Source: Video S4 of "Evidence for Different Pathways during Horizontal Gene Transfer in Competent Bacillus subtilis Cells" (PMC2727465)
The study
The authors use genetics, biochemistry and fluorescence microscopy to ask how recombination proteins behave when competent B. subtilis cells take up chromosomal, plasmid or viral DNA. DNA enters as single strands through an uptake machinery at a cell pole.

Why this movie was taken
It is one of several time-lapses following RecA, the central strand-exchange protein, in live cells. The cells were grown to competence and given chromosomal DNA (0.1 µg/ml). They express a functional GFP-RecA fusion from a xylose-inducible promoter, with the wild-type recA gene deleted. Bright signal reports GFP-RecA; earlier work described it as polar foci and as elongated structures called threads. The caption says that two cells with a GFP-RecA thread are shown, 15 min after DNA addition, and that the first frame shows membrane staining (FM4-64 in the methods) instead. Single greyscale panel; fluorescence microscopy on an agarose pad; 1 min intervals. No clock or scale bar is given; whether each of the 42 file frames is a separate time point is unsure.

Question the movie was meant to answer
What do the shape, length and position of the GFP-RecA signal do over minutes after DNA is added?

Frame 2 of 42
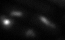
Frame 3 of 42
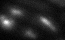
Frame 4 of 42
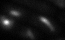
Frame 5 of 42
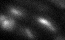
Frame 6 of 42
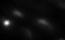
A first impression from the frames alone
Polar thread detaches and becomes a compact bundle inside the cell. Seen: the thread first begins near the cross-band and is richest there. By frames 26-30 it is a dense inner bundle with a faint tail toward the cross-band, and by frames 33-39 it is mostly an inner bundle. Its cross-band end recedes while its inner end changes little, and its share of signal does not fall according to the notes. Inference: the entry-side end may be released after uptake finishes, with RecA then packing inward. Sliding of a whole bundle along DNA, or tilt of the polar end out of focus, are alternatives. The faint tail returning at frames 38-42 means release is not proven.

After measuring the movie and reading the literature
RecA thread shortens and shifts into the cell
In one bacterium given DNA, a RecA thread lying near one cell end first lengthened and then became a shorter rod deeper in the cell, but whether it let go of the DNA-entry site, or DNA entry had ended, was not tested.

The tests that would decide whether RecA leaves the uptake pole when DNA entry ends cannot be run on this movie: there is no uptake marker, no labelled DNA, no timed end of uptake and no z-stack. What can be tested is shape and position, in one thread.

That thread lengthens from 10.1 to 13.7 px by frames 13-18 and then shortens to about 7.5 px from frame 27, at constant width. The result holds at three thresholds and, with few frames per block, in focus-matched frames. Against the first frames the loss is only about a quarter. Its cross-band end recedes 8.8 px uncorrected, or 5.7-7.5 px depending on which other object is used as reference. The inner end also moves, by 3.1-5.1 px, so the first reader's fixed inner end is wrong. The thread never clearly began at the band: it stops 5-6 px short from the start, with band signal at 0.12 of peak.

Several measurements go against a packing story. Peak relative to total signal rises while the thread shortens, but returns to its starting value by frames 37-42. Signal share is steady among the four objects, yet the ratio to one neighbour rises and to another falls, and every frame is rescaled. The second thread in the movie compacts near frames 11-13, lengthens again, and is short once more only at the end. Compaction there is reversible.

Across movies the pattern is not a rule. One of two threads here shows it lastingly. Of three other movies, S1 shows it partly, with its inner piece shortening from 19.5 to 10.1 px while a pole-side piece persists; S2 condenses toward its original focus; S3 lengthens and stays long.

The best account is ordinary thread growth and shrinkage, here biased to the cross-band side. Tilt out of the focal plane is the main rival: focus of an object in another cell does not track thread length, but that cannot exclude local tilt. Release after uptake is not excluded and has no direct support.

The paper already says that S4 threads grow and shrink, shows separated polar and inner structures in Fig. 2C, reports apparent retraction, and speaks of threads moving away from the pole. Fig. 7 draws the thread reaching the uptake machinery. A later study describes extension and retraction of B. subtilis RecA threads in break repair, dependent on ATPase activity. What is left as new is the measured course of one thread. The original 2005 thread report could not be checked.

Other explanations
(a) Release from the uptake pole after entry ends, then packing inward: ~7%. Needed tests that cannot be run: uptake-protein marker, labelled DNA, timed end of uptake, z-stack. Against: not seen joined to the band; far-side tail never fully gone; reversible compaction in the second thread; S2 condenses the other way and S1 keeps a pole-side piece.
(b) Tilt or foreshortening in a single focal plane: ~18%. For: thread bends and moves across the cell; the four objects change brightness differently. Against: constant width and no link to focus of the left object. That object is in another cell, so it cannot exclude local tilt.
(c) Whole-bundle sliding as sole cause: ~5%. For: both ends move inward. Against: length falls and the near end moves 1.5-1.8 times as far as the far end.
(d) Drift or display scaling alone: ~3%. Against: length needs no drift reference; linear rescaling leaves half-maximum length nearly unchanged.
(e) Bleaching: ~2%. Uniform bleaching does not move a relative edge; uneven exchange is not excluded. The authors raise bleaching for Fig. 2C right.

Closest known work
PMC2727465 (source, opened): nearest. Same movie described as growing and shrinking; threads moving away from the pole and separate inner structures are stated. Left as new: only measured end positions and lengths for this one thread.
PMC9769622 (passages opened): B. subtilis RecA threads after a double-strand break extend, retract and remodel, depending on ATPase activity. Same kind of behaviour; differs in trigger and has no uptake pole reference.
PMC8443446 (one passage opened): E. coli RecA structures form at a break and disassemble minutes before repair is complete.
PMC6028544 (passages opened): cites RecA bundles forming and disassembling after I-SceI breaks; none in its own system.
PMC6156202 (passages opened): filamentous RecA-YFP colocalises with labelled donor DNA; no thread time course in those passages.
PMC3527212 (passages opened): RecX-modulated thread disassembly after DNA damage.
Kidane and Graumann 2005 (Cell), the first thread report, was not returned by the searches and not opened, so priority there is unchecked.

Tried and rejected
Fixed-frame edge tracking overstated the recession because other objects shift the same way. Faint-neighbour registration could not fix motion along the cells, although an artificial 4 px shift was recovered. A first shape measurement caught the bottom object at frames 37-42 and was redone masked. Normalising to a faint corner cell was noisy. Search for a lasting repeat in the second thread failed: compact only at 11-13 by eye and 37-42 by measurement, long between. Signal conservation and permanent densification were not established.

